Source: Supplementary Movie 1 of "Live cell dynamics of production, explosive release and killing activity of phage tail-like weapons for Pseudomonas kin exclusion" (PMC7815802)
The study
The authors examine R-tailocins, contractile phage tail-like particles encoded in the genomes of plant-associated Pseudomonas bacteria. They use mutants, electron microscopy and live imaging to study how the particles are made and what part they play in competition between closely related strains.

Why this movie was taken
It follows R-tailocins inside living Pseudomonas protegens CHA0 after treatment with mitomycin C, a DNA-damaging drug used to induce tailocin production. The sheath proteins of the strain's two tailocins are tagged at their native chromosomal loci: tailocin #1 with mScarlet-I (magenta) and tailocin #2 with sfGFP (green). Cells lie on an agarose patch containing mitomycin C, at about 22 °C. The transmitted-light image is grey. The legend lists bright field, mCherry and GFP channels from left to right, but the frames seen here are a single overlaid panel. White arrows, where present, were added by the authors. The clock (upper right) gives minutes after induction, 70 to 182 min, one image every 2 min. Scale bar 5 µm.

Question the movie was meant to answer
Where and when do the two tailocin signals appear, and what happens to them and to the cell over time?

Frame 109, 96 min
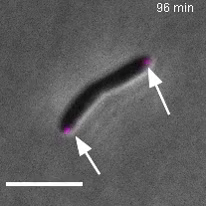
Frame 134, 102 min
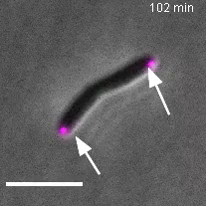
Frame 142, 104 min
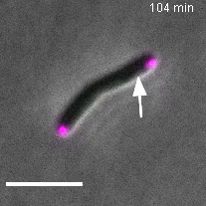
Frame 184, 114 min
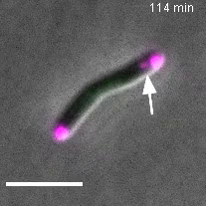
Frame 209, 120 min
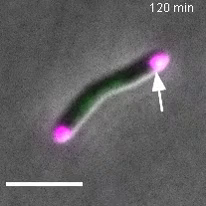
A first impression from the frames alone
Sheath structures repeatedly appear away from the pole and then end up at or near it. Seen: three sheath foci first appear off-pole. One lies on the side wall beside a pole at about 88-92 min and is replaced by a tip focus by 94 min. One lies about 1 µm inside a polar focus at 106-108 min and joins it by 118 min. One lies near mid-cell at 124 min and comes within about 1.1 µm of the same polar cluster by 146 min, with pauses and uneven steps and no clear return. Inference: polar clusters may be storage sites for particles built elsewhere, with an assembly phase followed by a transit phase. Nucleoid exclusion plus trapping could do this without a motor, but a polar anchor or directed process is not excluded. Two of the three went to the same pole, which also holds most tailocin #2.

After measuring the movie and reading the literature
Some phage-tail weapon spots reach cell ends
In drug-treated bacteria, 5 of 12 followed spots of phage-tail-like weapon protein merged with a cluster at the cell end and 3 of 12 did not travel to an end; the source paper already reports such movement, and nothing here shows what causes it.

No movie opened has a DNA marker, fast sampling or an untagged control, so the proposed storage and transit phases cannot be tested. What can be checked is whether sheath spots start away from a pole and end at one. Some do, some do not, and the source paper already reports the movement.

I followed 12 magenta spots first seen away from a cell end, in 8 cells of Movies 1, 2, 4 and 5. Five merged with an end cluster, two approached it, three did not travel to an end and two could not be resolved. Several movers carry the authors' arrows, so these numbers are not rates.

In this movie the clearest case is the mid-cell spot, which closes from 3.08 to 1.30 µm from the north-east cluster between 124 and 146 min, with a pause and two small reversals. Growth is not carrying it, because its relative position rises from 0.62 to 0.86. Another spot merges by 118 min. The subpolar example is a single 2-min step in which replacement is as likely as movement, and the first north-east spot is already at the tip when detected. So 'three foci first appear off-pole' leaves out a counter-example.

Movies 2 and 4 repeat merging. Movie 5 speaks against a general rule: in two of three cells a mid-cell magenta cluster brightens in place for about 50 to 65 min. In Movie 4 two spots stay beside a cell junction, a green spot drifts towards the junction, and one mover seems to retreat 1.1 µm before arriving, or was replaced between 5-min images.

Slow passive motion with exclusion from DNA and coalescence, known for E. coli aggregates, would allow ends, junctions and mid-cell gaps as resting places. I hold it at about 50%. Against it, the arrowed main track is more polewards than a random walk usually gives (p about 0.01, or 0.05-0.10 if it was the best of four to eight). Directed transport, polar capture and tag-driven clumping remain open; the tag does alter tailocin #1.

The paper states centre-to-pole migration in its abstract, Results, Figs 4 and 8 and legends, and favours active transport. What remains is a modest caution. Imaging every 1-5 s with a nucleoid marker, on spots chosen blind, would decide.

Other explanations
(a) Active or directed transport, the authors' preference. About 15%. For: 9 of 11 polewards steps in one track; correlated steps in Movie 2 (lag-1 0.60, but 8 of 12 polewards, p 0.076). Against: reversals, pauses, 2 mid-cell clusters that do not travel.
(b) Polar anchor or curvature capture. About 15%. For: merging without later escape seen. Against: mid-cell and junction clusters persist.
(c) Clumping caused by the tags, which may add to any of these. About 20% as main cause. For: the mScarlet tag changes tailocin #1 conformation and lowers activity; raised in peer review. Against: the authors state that other tagged proteins and constitutive GFP/mScarlet never polarise (not shown).
(d) Elongation carrying foci. Rejected for the mid-cell track as whole cause (relative position 0.62 to 0.86); not tested for the others.
(e) Fading and re-formation at a new place. Unlikely for the mid-cell track (seen at all 12 time points), about even for the 92-94 min step and not excluded for the 5-min Movie 4 tracks.

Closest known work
Nearest: PMC7815802 (source, opened): same cell and same migration claim. What is left is a small caution: first foci can be at the tip, and 3 of 12 followed foci did not travel.
PMC3636022 (passages opened): E. coli aggregates diffuse and are kept at poles and mid-cell by nucleoid occlusion; same pattern, different cargo.
PMC4123723 (passages opened): fast addition of aggregating protein favours both poles; not tailocins.
PMC5966378 (passages opened): complexes held at one pole by nucleoid occlusion.
PMC10066040 (passages opened): Streptomyces contractile injection systems largely static; similar machine, different cell.
PMC7393140 (passages opened): lambda capsid foci form in phage DNA clusters; tailocins have no such DNA.
PMC9213528 (word search only): nothing on localisation found.
PMC9067925 (abstract only): jumbo-phage bouquets.

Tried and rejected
Unseeded tracking locked on to the authors' arrow; replaced by seeded tracking, whose seeds I placed by eye. Bend-spot search failed. Elongation rejected for one track. One-track p values (0.005-0.014) are not used as evidence of a motor: selected focus, 11 steps. Movie 2's left focus: 8 of 12 polewards, p 0.076. Movie 2's late right focus only closes from 1.05 to 0.69 µm with a 4-px reversal and is counted as not merged. One Movie 4 focus near the junction disappears between 130 and 135 min: unresolved. Correction: my first version called Movie 4's two-colour mover a simple approach; it may have retreated 1.1 µm first or been replaced.

